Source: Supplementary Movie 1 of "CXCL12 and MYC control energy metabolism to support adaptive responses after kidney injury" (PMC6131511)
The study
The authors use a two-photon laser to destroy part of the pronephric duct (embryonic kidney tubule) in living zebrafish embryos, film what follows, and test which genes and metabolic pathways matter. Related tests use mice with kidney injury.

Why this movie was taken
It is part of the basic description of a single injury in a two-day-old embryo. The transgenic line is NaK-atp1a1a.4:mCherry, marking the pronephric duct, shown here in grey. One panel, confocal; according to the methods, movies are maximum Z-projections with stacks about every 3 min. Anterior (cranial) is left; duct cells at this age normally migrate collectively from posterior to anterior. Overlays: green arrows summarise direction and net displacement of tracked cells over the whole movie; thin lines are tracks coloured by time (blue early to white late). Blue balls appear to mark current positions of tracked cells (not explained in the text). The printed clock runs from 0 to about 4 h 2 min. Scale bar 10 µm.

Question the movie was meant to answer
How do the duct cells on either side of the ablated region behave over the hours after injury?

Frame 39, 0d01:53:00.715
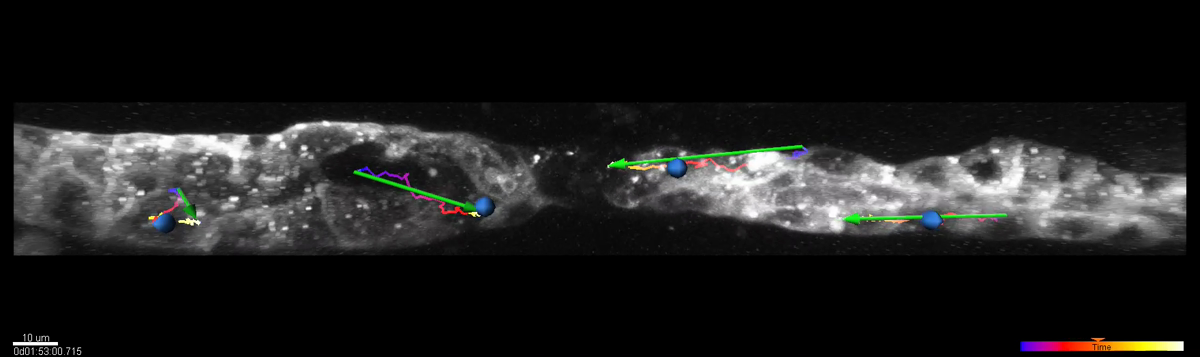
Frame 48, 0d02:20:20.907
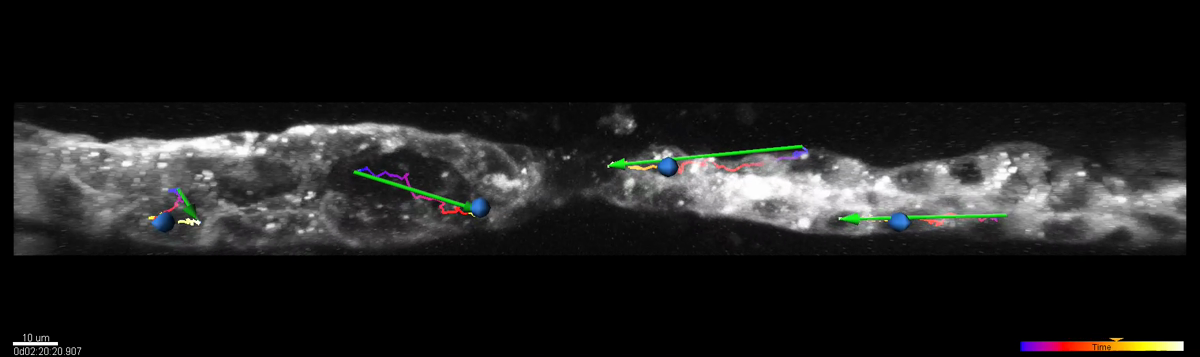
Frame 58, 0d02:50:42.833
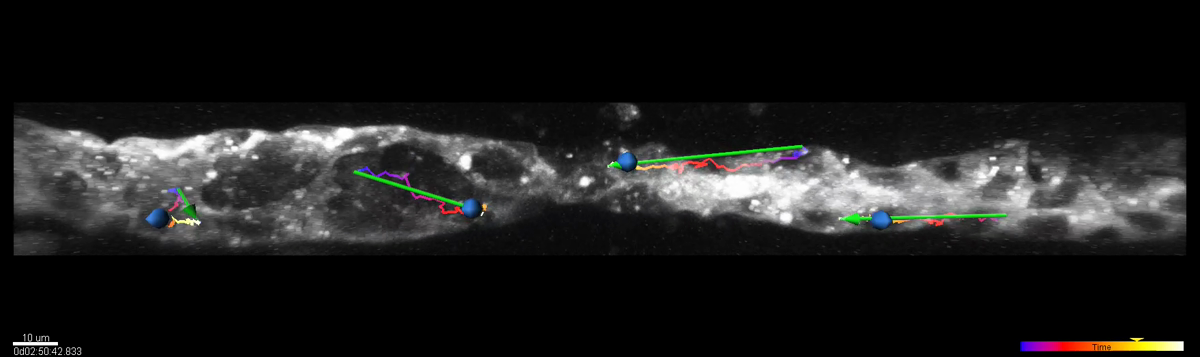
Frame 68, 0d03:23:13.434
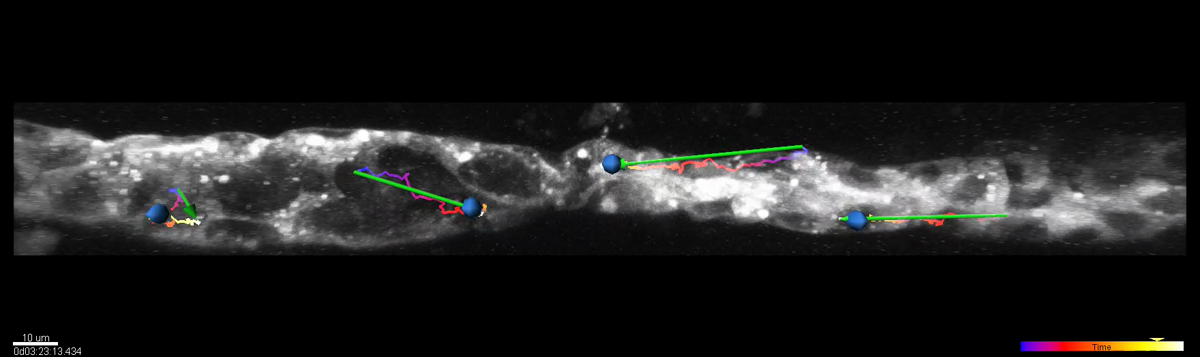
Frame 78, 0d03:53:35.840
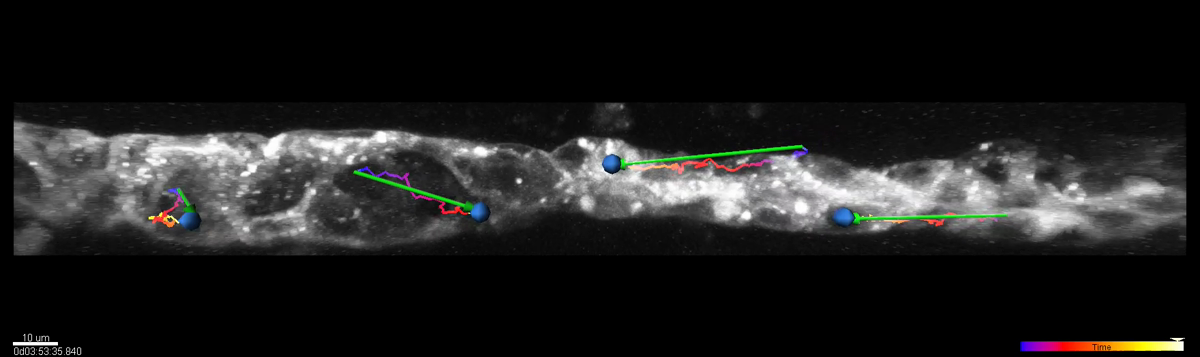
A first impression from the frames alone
Granules gather inside a dark posterior space, and a rounded bright mass follows. Seen: a dark oval space is fairly empty at about 2 h 02 min. It is speckled by 2 h 20 min, holds a small granular cluster by 2 h 23 min and bright lobed bodies by 2 h 35 min. Bright bodies stay there to 2 h 59 min, and by 3 h 05 min a smooth bright rounded mass about 7 µm across, with a separate bright granule beside it, lies nearby. The earlier notes do not describe this. Inference: epithelial cells may be engulfing or concentrating debris in phagolysosomes, a cell may be fragmenting, or shed material may be collecting in a lumen pocket. The link between cluster and final mass is likely but not proven.

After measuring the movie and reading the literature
Granules and a bright lump beside a wound
In one zebrafish kidney tube healing after a laser cut, bright specks appear over the rear of a dark, nucleus-sized space and that rear part then turns bright, but this flattened movie cannot tell swallowed debris from specks and cell body lying above or behind a nucleus.

The deciding tests, single planes, an acid or death marker and a label on ablated cells, are not available, so the cause stays open. What follows concerns 1 oval in 1 embryo.

After a laser cut, the posterior stump of the zebrafish pronephric duct crawls toward the gap. The first reader saw granules gather in a dark oval there, followed by a bright rounded mass.

The pixels bear out the core. The oval, about 8 x 4 µm, is nearly free of puncta in frames 42-47 and holds up to six by frame 59. Its brightest punctum rises from the bottom tenth of comparable patches to the 85-96th percentile in frames 51-59. A bright lobe about 7 µm across appears at frames 60-61.

Three details need correction. The region had puncta before its clear phase. The bright granule beside the mass is old. A dark strip still travels ahead of the mass to frame 74.

Does the cluster become the mass? The front of the mass forms where the cluster was by eye, and brightness had been rising since frame 47. Yet granules over ovals are common, in 10 of 20 oval tracks, and brightening followed in 1 of 7 with granules and 1 of 7 without. The link in place is seen; identity is not.

My preferred reading is ordinary: vesicles over or beside a migrating cell's nucleus, then bright cytoplasm or a neighbour covering its rear. My first version, sideways sliding, was tested and not supported: motion in the plane predicts 184 where 197 is seen in frame 60. Arrival from another depth or brightening in place remains. A longer interval and tissue shift at frame 59 and saturation allow a focus contribution.

Uptake of debris remains possible. One published still of another injured embryo, Supplementary Fig. 2b at 3 h, shows a granule cluster in one dark oval among mostly clear ones, which speaks for a real, recurring motif. But no granule was followed from the gap into a cell.

None of five other movies shows the sequence; only Movie 2 could. The paper pictures granules without describing them. Debris after tubule laser injury and engulfment by fish epithelium are published.

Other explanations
A. A duct cell swallows or concentrates debris in a vacuole: about 20%. For: debris lies in the gap; lobed granules rearrange; a granule cluster in a dark oval is also seen in a second embryo; brightening is partly in place. Against: 0 granules were followed from the gap into the oval; no net rise of puncta in this stump; no marker.
B. A cell dying and rounding up: about 10%. For: lobed bodies, then a rounded mass. Against: the mass keeps pace with the tissue and persists to about frame 78 while dimming, with no break-up seen.
C. Material collecting in a pocket of lumen: about 10%. For: granules shift about. Against: nucleus-sized space at the outer wall.
D. Focus, recentring or projection change: about 15%. For: extra 2 min and 6.4 px shift at frame 59, saturation, maximum projection, and brightening not explained by motion in the plane. Against: brightening begins about ten frames earlier.

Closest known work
PMC4092191 (matched passages read), nearest: laser-injured zebrafish kidney tubule. Same: injured cells spill content into the lumen, membranous debris forms a plug, presumably cleared later. Differs: upstream lumen plug, not granules over a dark oval in the advancing stump.
PMC13522565 (passages read): zebrafish embryonic epithelium engulfs apoptotic cells and forms phagosomes. Same: epithelial phagocytosis in live fish. Differs: marked targets, early embryo, no kidney, no wound.
PMC9455417 and PMC9322613 (searched inside): same injury model; no passage on granules or engulfment in the fish duct.
PMC3931630 (search opening only): full-length mCherry was released from a lysosomal fusion; a lead only.
Left as new: one unexplained granules-then-bright-mass sequence in one oval.

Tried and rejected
Automatic tracking of the cluster failed: from frame 55 it jumped to the brighter granule, so cluster positions are by eye. 'New granule at 3 h 05' rejected (followed from about frame 40). 'Dark space filled completely' rejected (remnant to frame 74). Sideways sliding of bright tissue, which I first favoured, was not supported by the motion test. Stump-wide granule build-up rejected: strong puncta 78 in frame 3, 96 in 53, 77 in 62, 79 in 81; but the anterior stump rose from 79 to 130 by frame 35, then 110, and Movie 2's right flank rose from 16 to about 50 while brightness and incoming tissue changed. These rises would fit uptake but do not show it. Fig. 2a could not be registered to the movie.

